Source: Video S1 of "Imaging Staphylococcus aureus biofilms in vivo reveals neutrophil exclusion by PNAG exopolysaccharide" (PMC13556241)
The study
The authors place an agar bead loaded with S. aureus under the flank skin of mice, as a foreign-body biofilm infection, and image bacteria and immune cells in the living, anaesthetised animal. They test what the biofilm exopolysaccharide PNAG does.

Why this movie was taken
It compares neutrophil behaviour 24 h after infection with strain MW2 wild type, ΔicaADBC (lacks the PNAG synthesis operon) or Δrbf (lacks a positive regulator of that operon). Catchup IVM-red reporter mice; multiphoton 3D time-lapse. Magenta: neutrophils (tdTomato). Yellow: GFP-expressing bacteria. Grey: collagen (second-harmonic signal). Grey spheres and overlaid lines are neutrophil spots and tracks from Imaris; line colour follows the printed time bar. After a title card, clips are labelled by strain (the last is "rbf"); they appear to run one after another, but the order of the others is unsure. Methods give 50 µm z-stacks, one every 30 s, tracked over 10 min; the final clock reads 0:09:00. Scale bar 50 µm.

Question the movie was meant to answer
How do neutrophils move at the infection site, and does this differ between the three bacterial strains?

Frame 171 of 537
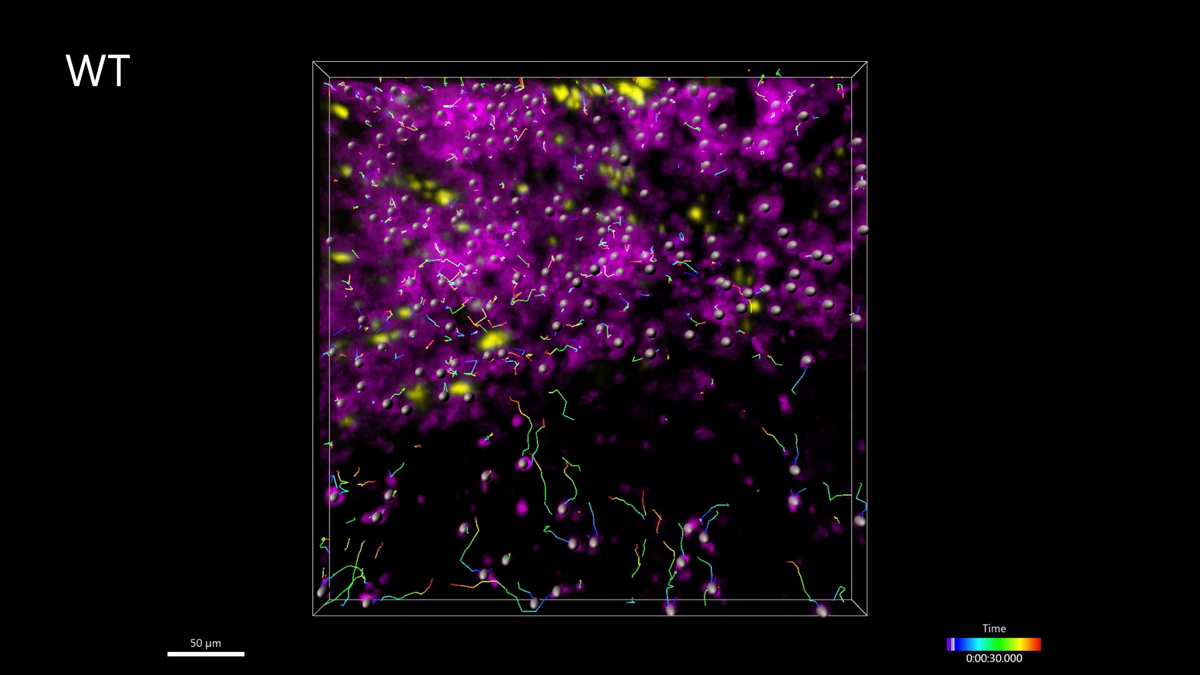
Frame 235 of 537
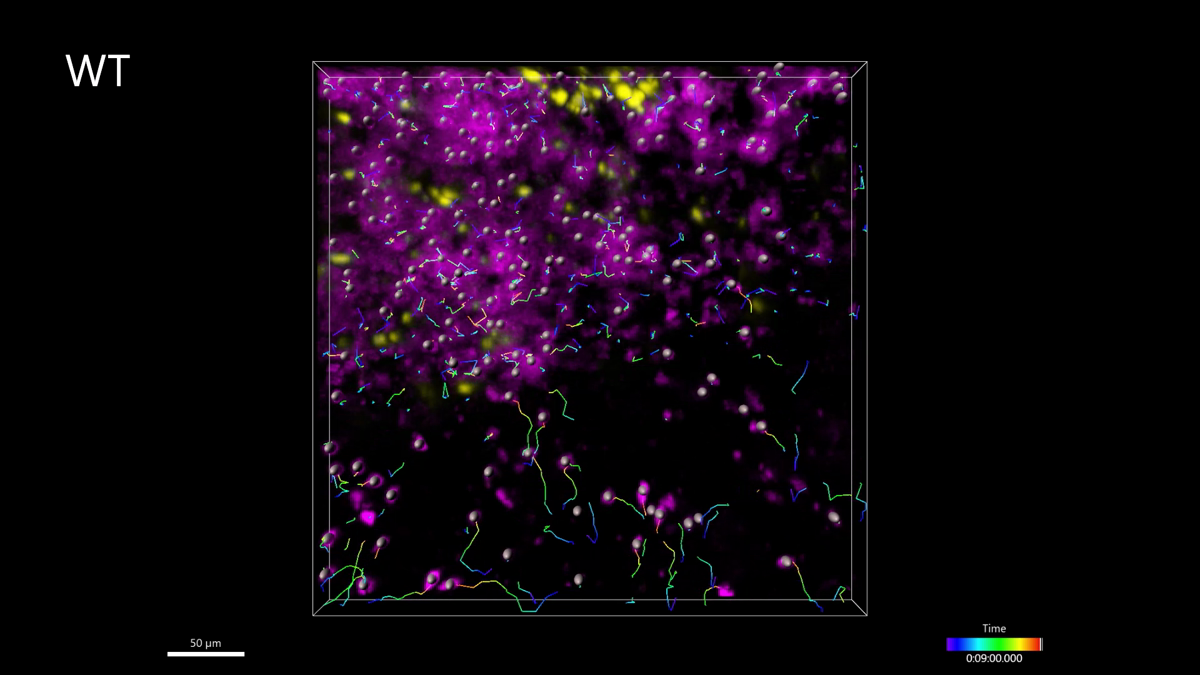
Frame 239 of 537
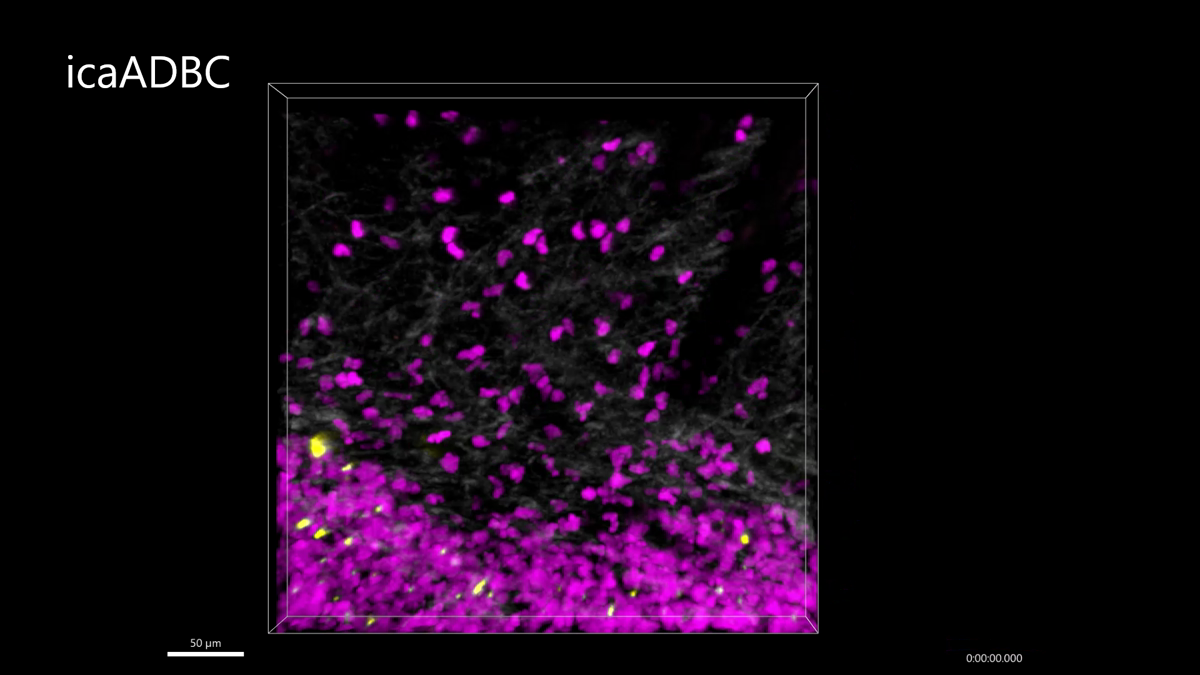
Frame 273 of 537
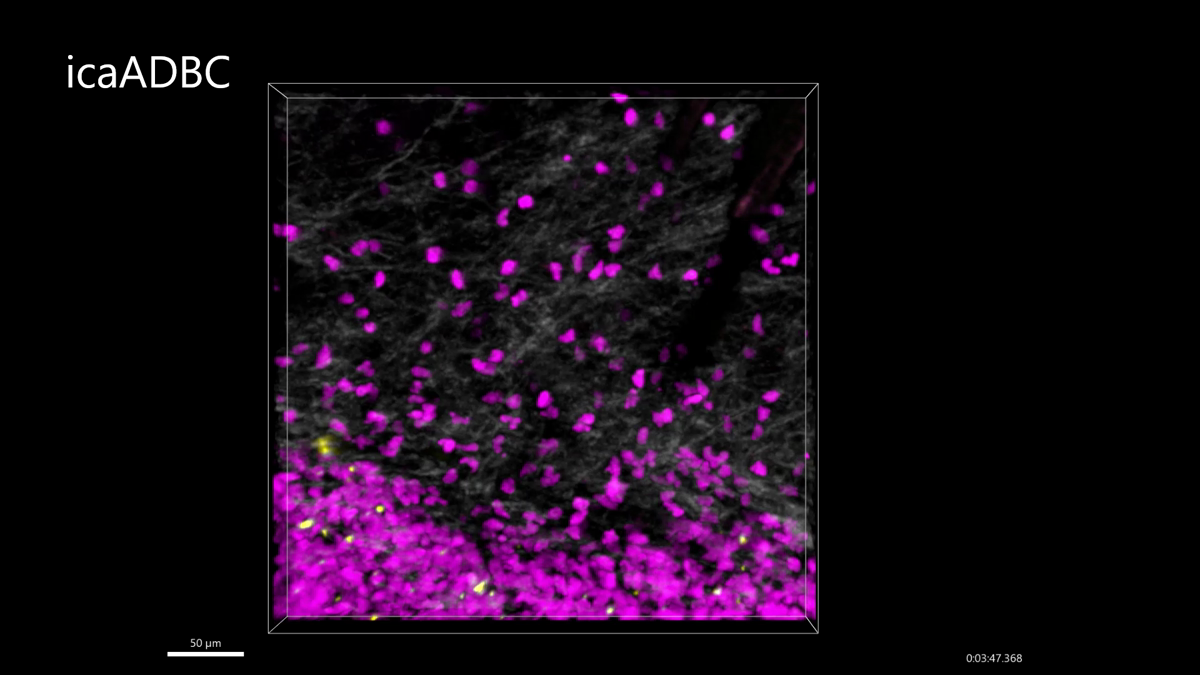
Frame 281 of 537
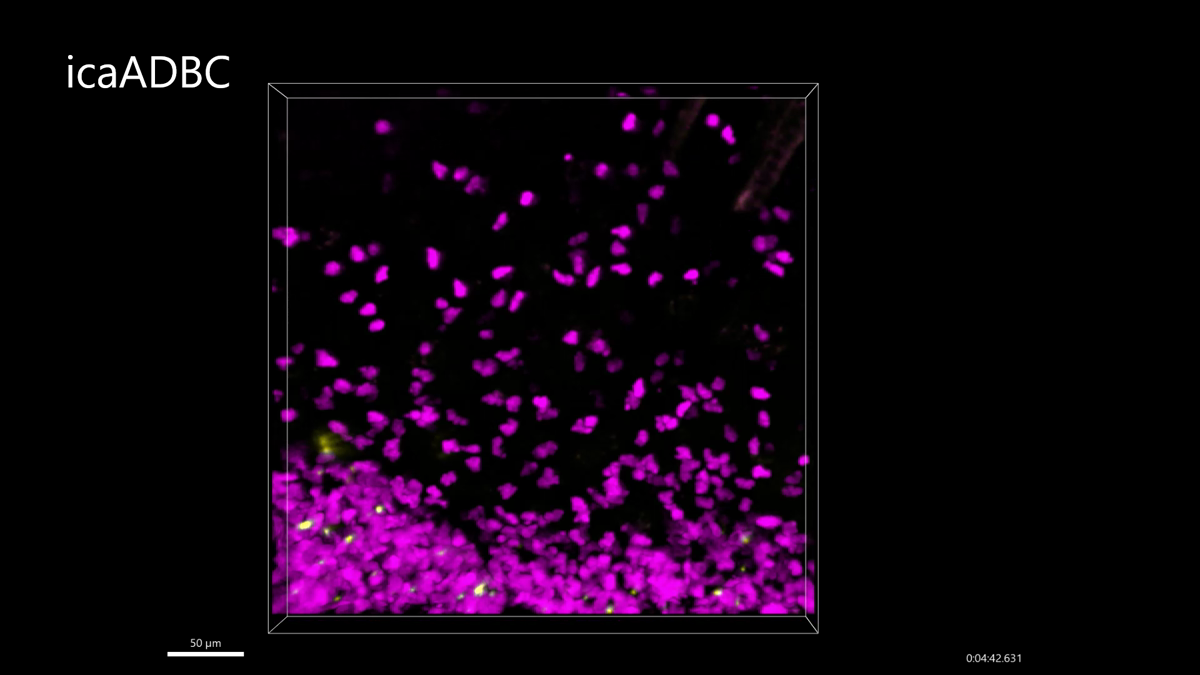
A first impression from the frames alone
Neutrophils lose net motility across the whole infiltrate, not only beside visible bacteria. Seen: track overlays show short, kinked paths throughout the packed neutrophils and paths of tens of micrometres outside, and the short paths do not obviously converge on GFP foci. Known: neutrophils can arrest through LTB4-driven swarming, receptor desensitisation, phagocytosis or death. Inference: a property of the whole cell mass (crowding, shared signals, attractant saturation or loss of viability) may hold them even where they touch no bacteria. This would create an immobile zone independent of PNAG. Linking errors between packed cells are the main rival.

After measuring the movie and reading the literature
Packed neutrophils stand still, near bacteria or not
In one of three filmed staph infections in mouse skin (the rbf mutant), neutrophils packed at the infection site clearly hardly move over two minutes while those outside crawl, and they are as still 30-50 micrometres from visible bacteria as beside them; the other two films agree only in part.

Needed but impossible here: a viability dye, sparse labelling and receptor blockade. What follows concerns movement only, in one field per strain.

The first reader saw short, kinked tracks throughout the packed neutrophils and long ones outside. Because trackers fail where cells touch, I asked instead whether the raw magenta texture stays in place.

In 1 of 3 clips, rbf, the answer is clear. Texture two minutes apart correlates at 0.86 deep in the mass and 0.14-0.24 more than 15 um outside. Net displacement over two minutes is 1.5 um inside (404 windows) and 4.5 um outside (639). Overlaid moving cells score only 0.21-0.37, and collagen texture does not explain the pattern. Link steps in the mass are 0.7 um against 5.5 for displaced spots. The mass is slow rather than frozen: correlation is 0.70 by about four minutes.

Wild type agrees by texture, 0.71-0.80 inside against about 0.3 far outside, but not by spots: speed is 4.62 um/min inside and 4.63 far outside, and net displacement differs little, 2.8 against 3.4 um. My spots in that diffuse mass may be poor, but this counts against the claim. In icaADBC persistence falls gradually over 100 um, only early frames are usable, and the inside sample is 17 windows. 'Across the whole infiltrate of all three strains' is therefore too wide.

Stillness is not confined to visible bacteria in the two clips that could be tested: 0.85-0.86 at every distance to 50 um in rbf, and 0.78 falling slightly to 0.71 in wild type. Dim or out-of-stack bacteria and secreted products remain possible. Swarm or abscess arrest is my best account, inferred; crowding, and dead cells or debris, are live rivals.

The paper gives velocity and displacement by strain and credits PNAG; no zone split is described. I read legends, not figure images, which were unavailable. Pooled speeds may partly reflect how much mass a field holds (in-mass share 0.56, 0.35, 0.15), but outer cells differ too.

The kind is known. PMC6990489 reports biofilm slowing independent of bacterial contact at 24 h, and PMC9038224 reviews arrest in swarms. What is left is a distance profile in an rbf mutant field, and a reason to analyse motility by zone.

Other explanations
1. Linking errors as sole cause: about 5%. Raw texture needs no tracks and displaced-set linking gives 5-6 um steps. Individual in-mass tracks are still untrustworthy. 
2. Static non-motile material (dead cells, debris, NETs, autofluorescence): about 20%. Collagen shading is unlikely; the rest is untested. WT mass is diffuse with few cell outlines. 
3. Physical crowding: about 20%. Fits rbf, where stillness follows density; WT sparser infiltrate is weak evidence against. 
4. Contact with bacteria or their local products only: about 10%. No fall-off with visible GFP in rbf; unseen bacteria remain possible. 
5. Drift or focus: not in WT or rbf; prevents use of late icaADBC. 
These are rough and several can act together.

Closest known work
NEAREST: PMC6990489 (opened). S. aureus in mouse ear, LysM-EGFP cells tracked with or without bacterial contact; cells arrest on contact early, and biofilm lowers speed relative to planktonic 'independently of the presence of bacteria', including at about 24 h. Left as new here: a distance profile across a packed mass, seen in a PNAG-regulator mutant. 
PMC9038224 (review, opened): GRK2 desensitisation stops neutrophils where swarms accumulate. Same kind of arrest; no PNAG or S. aureus biofilm comparison in the passages read. 
PMC8450000 (opened): same reporter mouse, 24 h S. aureus skin, pooled motility lower in WT than mgrA mutant; no zone split in the passages read. 
PMC8435793 (opened): cells arrested at biofilm periphery at about 2.5 h. 
PMC7593243 (opened): neutrophils near, not touching, an infected implant were faster than at a sterile one; opposite direction, day 3. 
PMC4192594 (opened): agarose-bead S. aureus, capillary crawling, first hours. 
PMC11189170 (opened): tracks ended when cells cluster. 
PMC10777075 (opened): limits of resolving cells in dense clusters.

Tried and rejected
First pass suggested the icaADBC mass was moving (about 0 at 4 min). Set aside because that segment has >8 px drift, a muscle fibre entering and a shifting volume edge; real motion there is not excluded. 
The first distance scale (1.82 px/um) was replaced by 1.54. 
Zone mix as the full cause of the strain difference rejected: outer cells differ too. 
Collagen shading rejected. Collagen-segment neutrophil correlations have imperfect grey subtraction and are not relied on. 
High-correlation patches at frame margins are the drawn box.
Not run: a moving-mass synthetic for WT or ica (only rbf cells were used).

